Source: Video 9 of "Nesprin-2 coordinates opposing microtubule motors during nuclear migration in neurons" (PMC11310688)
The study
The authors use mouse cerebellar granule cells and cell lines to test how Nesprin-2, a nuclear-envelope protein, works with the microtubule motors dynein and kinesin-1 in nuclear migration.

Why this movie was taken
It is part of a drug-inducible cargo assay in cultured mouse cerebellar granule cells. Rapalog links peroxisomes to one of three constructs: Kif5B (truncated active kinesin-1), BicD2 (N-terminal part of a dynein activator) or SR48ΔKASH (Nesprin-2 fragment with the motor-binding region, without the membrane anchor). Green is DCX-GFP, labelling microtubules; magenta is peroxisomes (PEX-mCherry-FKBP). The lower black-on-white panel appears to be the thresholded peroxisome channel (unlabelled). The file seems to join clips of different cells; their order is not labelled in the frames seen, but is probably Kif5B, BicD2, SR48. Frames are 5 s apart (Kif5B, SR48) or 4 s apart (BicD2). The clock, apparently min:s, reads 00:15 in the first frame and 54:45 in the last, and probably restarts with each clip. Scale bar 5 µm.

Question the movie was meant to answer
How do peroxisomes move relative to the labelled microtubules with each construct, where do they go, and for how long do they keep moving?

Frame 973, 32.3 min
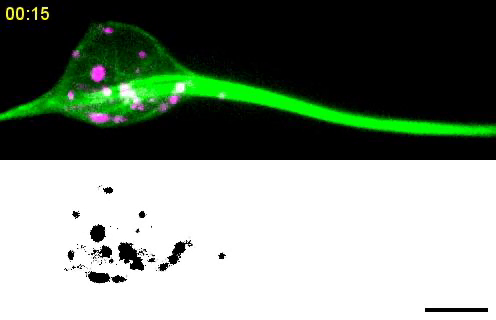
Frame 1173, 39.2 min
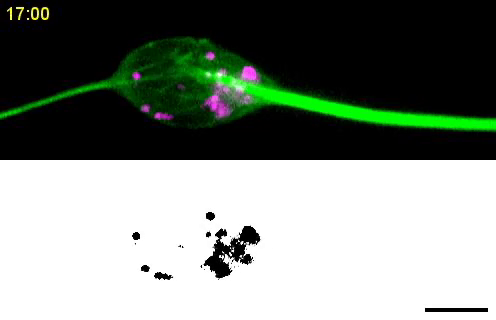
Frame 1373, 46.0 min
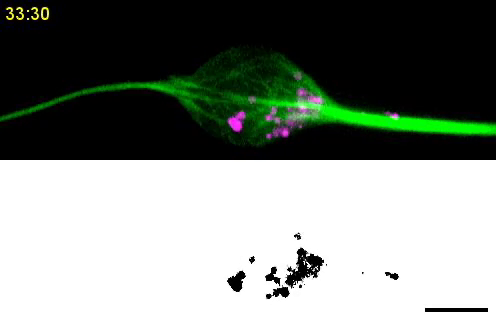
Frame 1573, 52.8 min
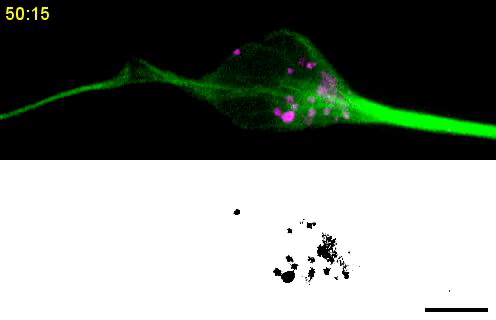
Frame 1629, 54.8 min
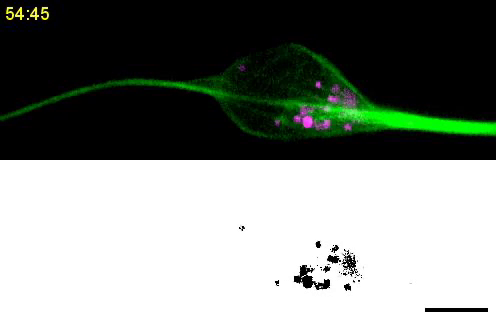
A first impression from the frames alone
The largest clump travels rearward, rounds the back of the nucleus, and returns forward on the other side. Seen: it moves 5-6 µm rearward, changes side at about 28:30-30:00, advances to about 48:00 and then falls back. It passes a same-side peroxisome that hardly moves, but some neighbours sweep round the rear with it. Known: the Nesprin-2 fragment can bind both kinesin-1 and dynein; nuclei rotate often in these cells [PMC7080992]. Inference: motor switching on mixed-polarity perinuclear microtubules explains most of the path, with nuclear or cage rotation likely during the turn. Such circling cargo may reveal the forces that normally turn the nucleus.

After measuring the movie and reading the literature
Nesprin-driven cargo loops around a neuron's nucleus
In one neuron, a clump of peroxisomes linked to a piece of the nuclear protein Nesprin-2 moves to the back of the cell body by itself, crosses to the other side while the surrounding microtubules roll slowly the same way, and comes forward again, partly carried along with the cell.

Untested first. The files cannot show nuclear rotation in this cell, which motor acts, or microtubule polarity; specificity for SR48 was tested only crudely and not supported. What follows concerns 1 clump in 1 neuron.

The observation holds. The largest peroxisome clump can be followed as one object of steady size through the biggest jumps. From the soma centre it goes from 3.4 µm ahead to nearly 5 µm behind (18.75-29.25 min), changes side at 28.5-30 min, is about 1 µm ahead by 47 min and then falls back 1.9 µm.

The rearward run is the strongest part. The clump moves back at 1.44 µm/min while other peroxisomes, even within 4 µm, drift slightly forward, and microtubule texture beside it hardly moves. Whole-cage rotation does not carry that leg.

The turn is mixed. From 27.5 to 30.5 min the main microtubule bundle slides 14 px the same way as the clump, which moves 44 px; neighbours follow on average, over only 18 steps. Texture matching disagreed on direction. So cage roll contributes, perhaps a third, with uncertain size. In Video 8, a peroxisome crosses the rear of another SR48 neuron while the bundle stays still, so roll is not required. That peroxisome does not make a full loop.

The return is mixed too. At 30-33.5 min the clump outruns neighbours and soma (1.22 vs 0.36 and 0.39 µm/min), but afterwards it keeps pace with them, and after 36.75 min local microtubule texture moves almost as far as it does (4.3 vs 4.7 µm). This later part looks like carriage, which fits the paper's forward-moving microtubules at about 0.6 µm/min (Fig. 7E). Motor switching therefore does not explain 'most of the path' forward, as the first reader wrote.

Fig. S5A draws microtubule plus ends at the rear, with SR48 cargo going both ways. On that scheme the rearward run would be kinesin-1 and the start of the return dynein: an inference. Rotation of the nucleus is expected for about 11-12 min per hour in wild-type cells (Fig. S2H) and remains open.

The source reports persistent bidirectional transport and shows this cell in Fig. 6F, but stops at 20.8 min. The nearest opened papers cover rotating nuclei and moving tracks. New is only the followed loop and its division into own and carried movement. That it reveals the forces turning the nucleus is not supported: cargo and cage turned together once, and separately once. Chromatin and plus-end labels in 3D, with motor-binding mutants, would decide.

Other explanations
1. Rotation of the whole cage carries the clump round the full loop: about 5%. For: bundle and neighbours drift the same way in the turn. Against: neighbours go slightly forward during the 5.6 µm rearward run.
2. The turn alone is mainly cage roll: about 20%. For: neighbours +0.56 ± 0.28 µm/min; at 30-33.5 min neighbours within 4 µm move sideways as fast as the clump (0.52 vs 0.43). Against: 44 vs 14 px; Video 8 crossing without bundle movement.
3. The nucleus rotates inside the cage and drags the clump: about 15%. Wild-type nuclei rotate for about 11-12 min per hour (read from Fig. S2H), so rotation in this hour is expected; not testable here. SR48ΔKASH lacks the membrane anchor, so only contact drag is expected.
4. Tracking swap: about 4% (constant size). Separately, figures are maximum projections with listed exceptions; if the movie is too, the clump may pass over or under the rear of the nucleus instead of round its back.

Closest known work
PMC11310688 (source, opened): nearest. Same cell, persistent bidirectional SR48 transport, and forward carriage on moving microtubules. Left as new: one clump followed through a full loop, and the separation of its own movement from cage roll.
PMC7080992 (opened): frequent nuclear rotation and mixed-polarity, dynamically attached perinuclear microtubules in granule cells (citing Wu et al. 2018); about nuclei, not a free cargo.
PMC13015778 (passages opened): a model of cargo carried by moving microtubules, and cargo going straight or rotating depending on tracks and opposing motors; no orbit of a nucleus in passages read.
PMC5719076 (abstract only): large phagosomes persist inward, small ones go both ways.
Wu et al. 2018 was not found by search and not read.

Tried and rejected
Two trackers lost the clump and the first threshold track left it during the rearward run; all were replaced by whole-path linking.
Results against the reading: no forward excess over neighbours or soma at 33.5-36.75 min; green texture moves nearly as far as the clump after 36.75 min, 4.3 vs 4.7 µm, though 'opposite side' gave -1.6; at 30-33.5 min soma-centre texture moved 2.2 of the clump's 3.5 µm, at-clump 0.8; turn texture disagrees in sign (-0.5 at clump, +1.0 soma centre, +0.9 opposite); late fall back shared in part by others and soma (-0.18 and -0.22 vs -0.87 µm/min).
Construct comparison failed: largest object behind centre SR48 20%, BicD2 22%, Kif5B 47% in Video 9; 11%, 8%, 21% in Video 8. The automatic soma outline and entering objects make this weak, but it does not support SR48 specificity.
Other peroxisome tracks broke into 80 fragments, so how many peroxisomes fail to loop could not be counted. Green beneath peroxisomes has compression ghosts and was masked.

